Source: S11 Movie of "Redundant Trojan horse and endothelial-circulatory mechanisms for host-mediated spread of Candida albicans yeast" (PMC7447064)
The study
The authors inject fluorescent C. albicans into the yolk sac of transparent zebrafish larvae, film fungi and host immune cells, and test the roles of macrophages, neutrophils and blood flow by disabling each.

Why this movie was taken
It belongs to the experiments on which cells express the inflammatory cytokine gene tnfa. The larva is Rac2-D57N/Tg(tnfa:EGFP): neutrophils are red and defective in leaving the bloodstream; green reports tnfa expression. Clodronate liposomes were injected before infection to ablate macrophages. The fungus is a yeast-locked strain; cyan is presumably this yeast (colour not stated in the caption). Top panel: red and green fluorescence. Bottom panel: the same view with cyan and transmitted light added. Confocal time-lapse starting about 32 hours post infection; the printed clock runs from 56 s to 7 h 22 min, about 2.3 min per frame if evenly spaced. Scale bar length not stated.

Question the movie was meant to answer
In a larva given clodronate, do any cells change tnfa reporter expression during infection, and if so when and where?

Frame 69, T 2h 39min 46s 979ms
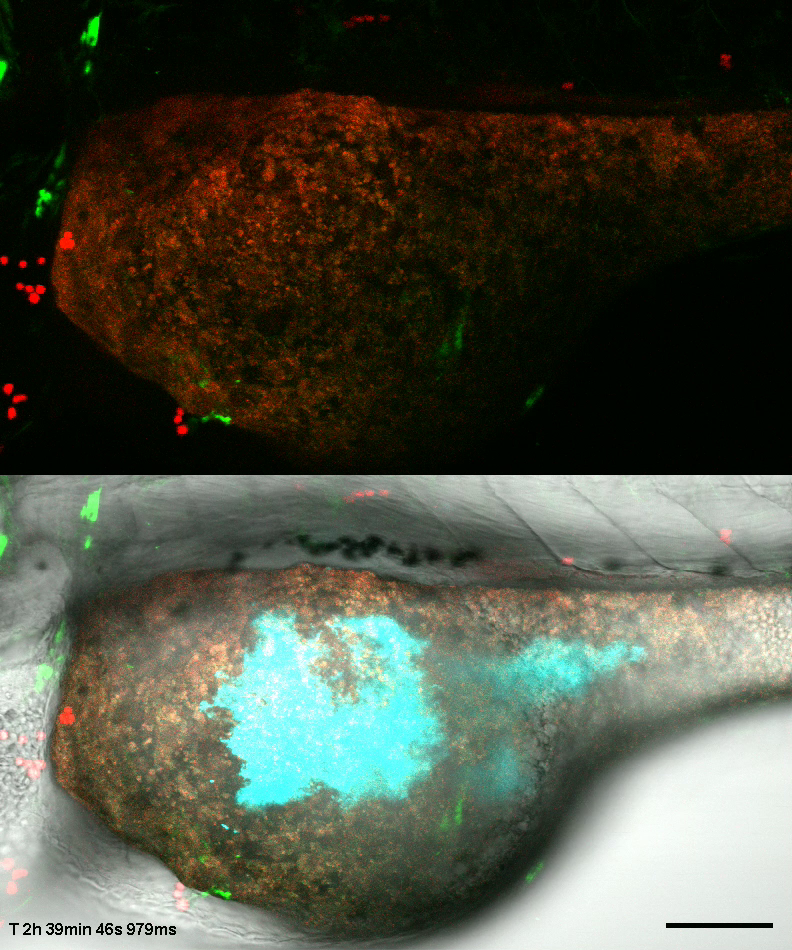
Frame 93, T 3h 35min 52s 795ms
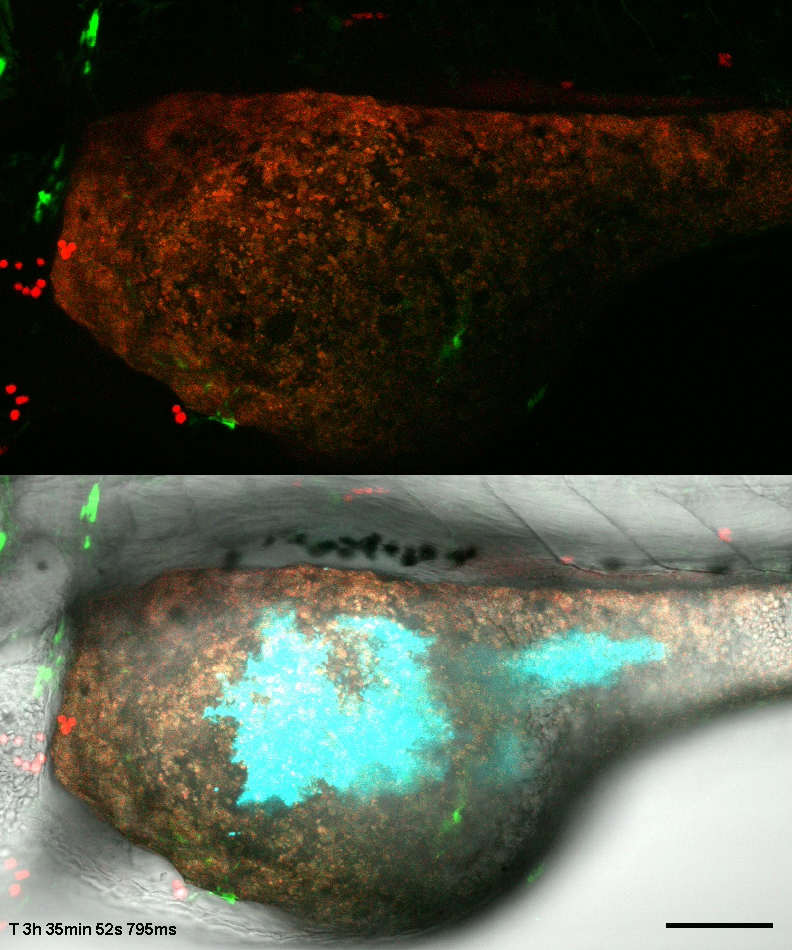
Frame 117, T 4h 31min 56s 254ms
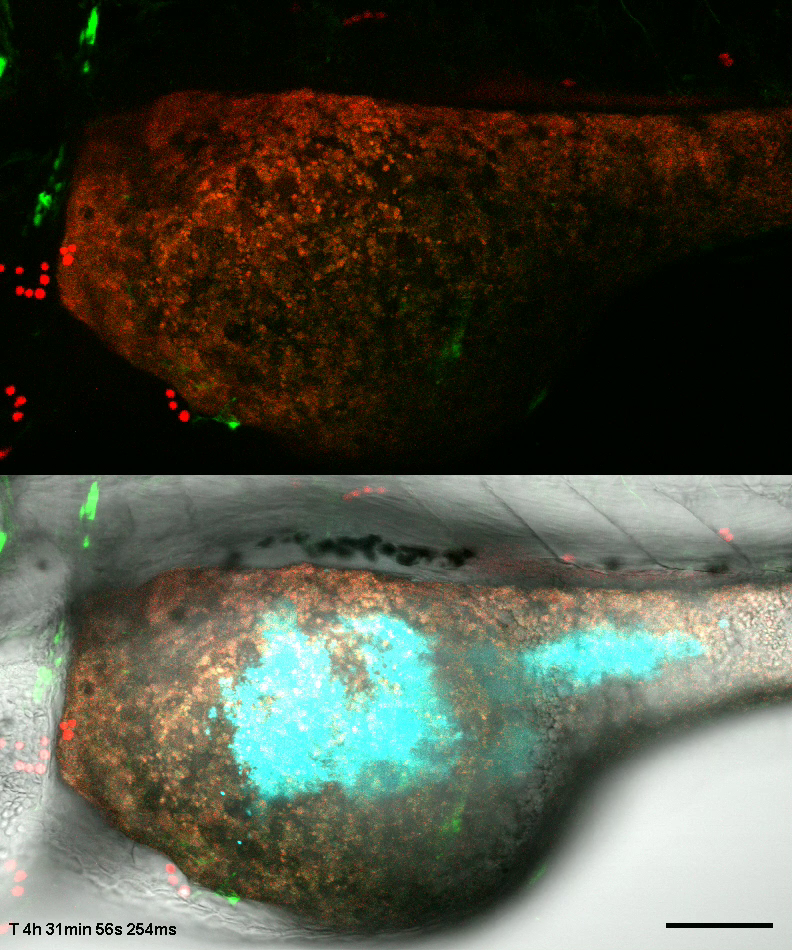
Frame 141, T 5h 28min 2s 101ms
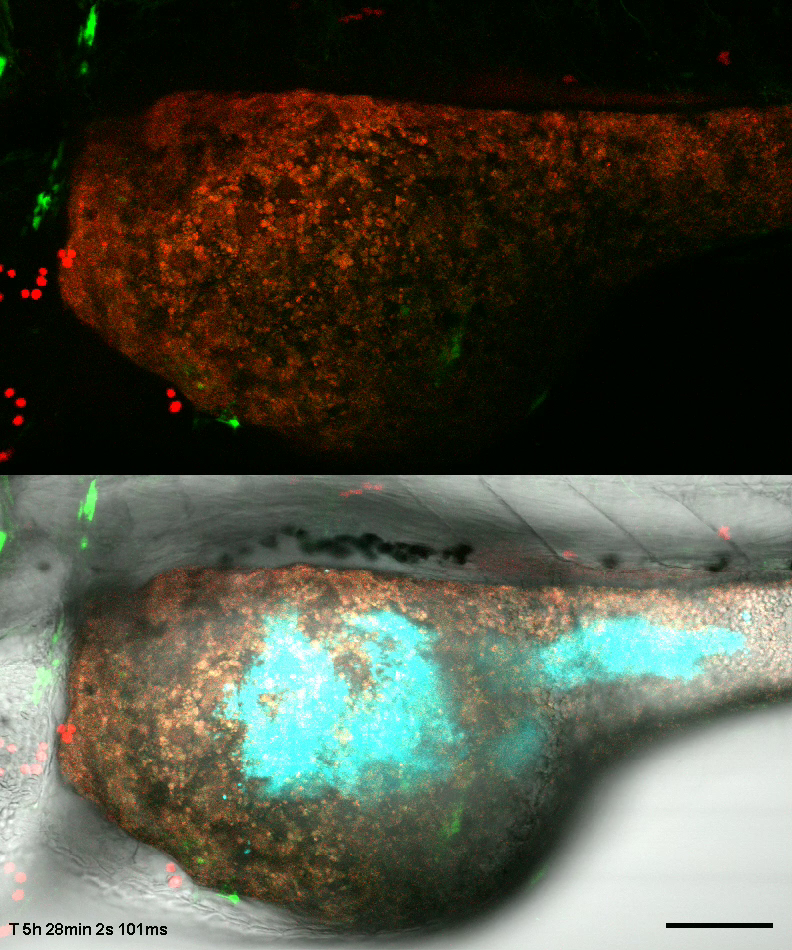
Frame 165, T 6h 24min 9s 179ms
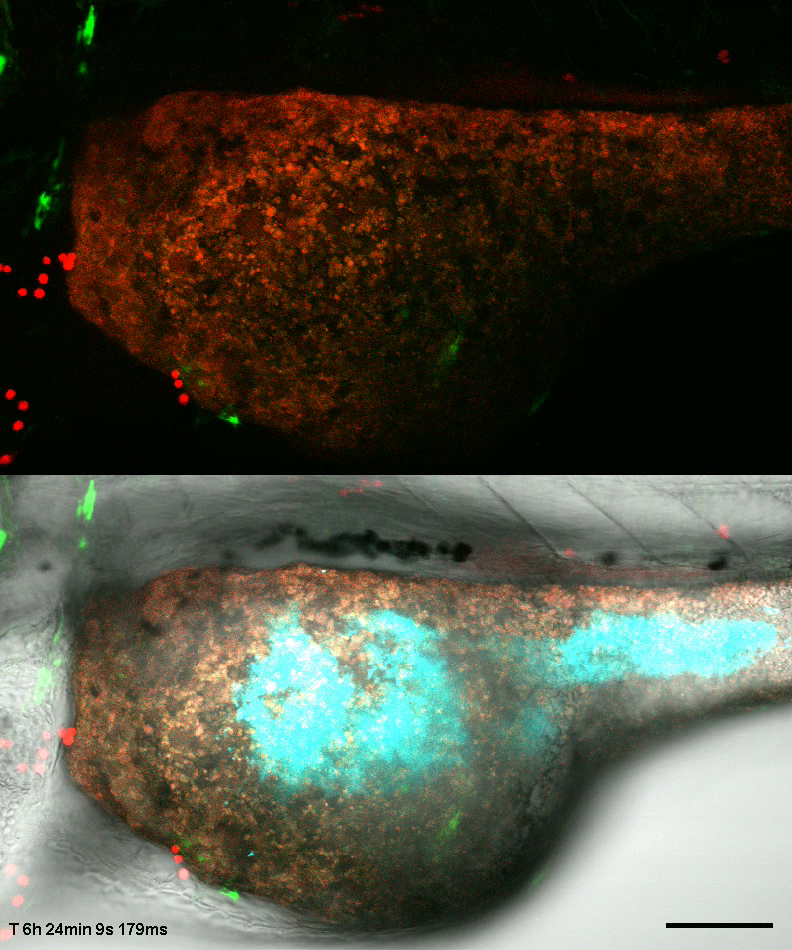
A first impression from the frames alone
Yeast tongue retreats, then streams tailward for hours past nearly stationary yolk granules, with no labelled leukocyte touching it. Seen: the tongue retreats by about half a scale bar near 2 h. From a little after 3 h it advances steadily until its tip leaves the field, and the detached spot ahead moves the same way. Granules just above hardly shift. The main mass loses area while the tongue gains it. Known: a yeast-locked strain cannot extend hyphae, and budding cannot produce a retreat. Inference: yeast may be carried in a deeper or fungus-made liquefied channel through otherwise stiff yolk, giving dispersal without host cells or hyphae. Focus change may explain part of the reversal, but explains the co-moving detached spot less well.

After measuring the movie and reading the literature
Yeast shifts tailward in yolk; retreat likely focus
In one infected fish larva, yeast inside the yolk appears to shift slowly into the narrow tail end of the yolk over about four hours, while its earlier apparent retreat is most likely a change of microscope focus.

The test that would decide this, a depth stack over time of this larva, was not available, so movement and focus cannot be fully separated. Everything below rests on one larva.

Yeast-locked Candida in the yolk of this clodronate-treated fish forms a main mass, a blurred secondary blob and a tongue in the yolk extension, with a small detached spot ahead. The first reader saw the tongue retreat and then stream tailward.

The retreat is in the pixels but is probably focus. Between frames 46 and 60 the tongue front recedes 55 px, half a scale bar, yet the spot stays at x about 709 and fades out. Nearby granules go soft, and sharpness falls and recovers in two extension windows. So the spot, offered as evidence against focus, points the other way here. The case is not clean: other windows do not follow, the granule pattern does not clearly return to its earlier state, and the blob dims while the tongue recovers. I put focus at 75%.

The advance is better supported as movement. From about frame 85 the tip runs tailward until it leaves the field, while granules above it shift 2-4 px. Four of four cyan bodies followed shift tailward: main mass, blob, tongue and spot. The spot travels 64 px and remains discrete, but the tip gains on it (1.6 against 1.07 px/frame). Focus keeps changing, with sharpness rising alongside tip position, so some of the speed may be optical. I put real displacement at 60%.

Cause is untested. The visible granules are not shown to lie at the yeast's depth, overlay clipping prevents tracking inside the tongue, and nothing shows a liquefied channel. Growth pressure, bulk yolk movement or flow into a narrowing would all fit. In 0 of 22 sampled frames did the tongue zone reach labelled-leukocyte brightness, but macrophages here are unlabelled unless they express tnfa.

It repeats in 0 of 2 comparable time-lapses: in S10 the mass grows in place, and in S17 a filamentous mass stays and fades. S17's fading also shows that area loss from the main mass is no proof of transfer.

The paper uses this movie only for absent tnfa expression. Its S1 Fig shows yeast far into the extension at 40 hpi, even in larvae scored without recruitment or dissemination, so the end state is ordinary. Legionella also grows in yolk and yolk tube out of phagocyte reach. What remains new is only the displacement over hours, in one larva and partly optical. My literature search was limited.

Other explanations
Focus drift explains the whole advance too (about 30%). For: extension sharpness rises with tip position (rho 0.72, 0.72 and 0.90 in three blue-channel extension windows), and the ventral pattern changes abruptly at about f110-120. Against: the spot stays discrete over 64 px, and separate bodies share a direction. rho between two rising trends is weak evidence; over f20-90 it is -0.05, -0.24 and 0.59.
Fungus-liquefied channel (about 5-10%, a sub-case of real movement). For: near-plane granules stay while yeast shifts. Against: the granules are not shown to be at the yeast's depth; no sign of a channel.
Unlabelled host cells carry it (under 5%). For: clodronate may spare macrophages, unlabelled unless tnfa-positive. Against: a broad front moving together.
Whole-larva drift: not the main cause; early drift 5-10 px, later extension drift under 5 px.
Budding at the tip only: unlikely, since rear edge, main mass and spot also shift.

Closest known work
PMC7447064 (source, opened): nearest. Same strain and site; S1 Fig A shows yeast in the extension at 40 hpi without recruitment. Left as new: only the hours-long tailward displacement itself, in one larva.
PMC10194968 (opened, passages): Legionella aggregates grow in yolk and yolk tube out of reach of phagocytes. Differs: organism, and growth rather than displacement in the passages read.
PMC4585009 and PMC6550087: search openings only, not opened; no comparable movement mentioned there. The source's reference 5 (earlier yolk model) was not found in the searches.

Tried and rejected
Texture tracking inside the tongue failed: overlay clips (up to 60% of sampled blue pixels), so streaks show granules. Transmitted-light shadow as a depth-independent marker: red under cyan drops and recovers with the cyan edge (150.8 to 167.1 on loss), compositing or absorption, not used. Granule-pattern matching for a returning focal plane: did not support a clean return. Spliced or repeated frames: none suggested. Main-mass loss as transfer to the tongue: rejected as proof, since S17 loses about 30% without streaming. Tests needed but not possible here: depth stack over time, beads, photoconversion.

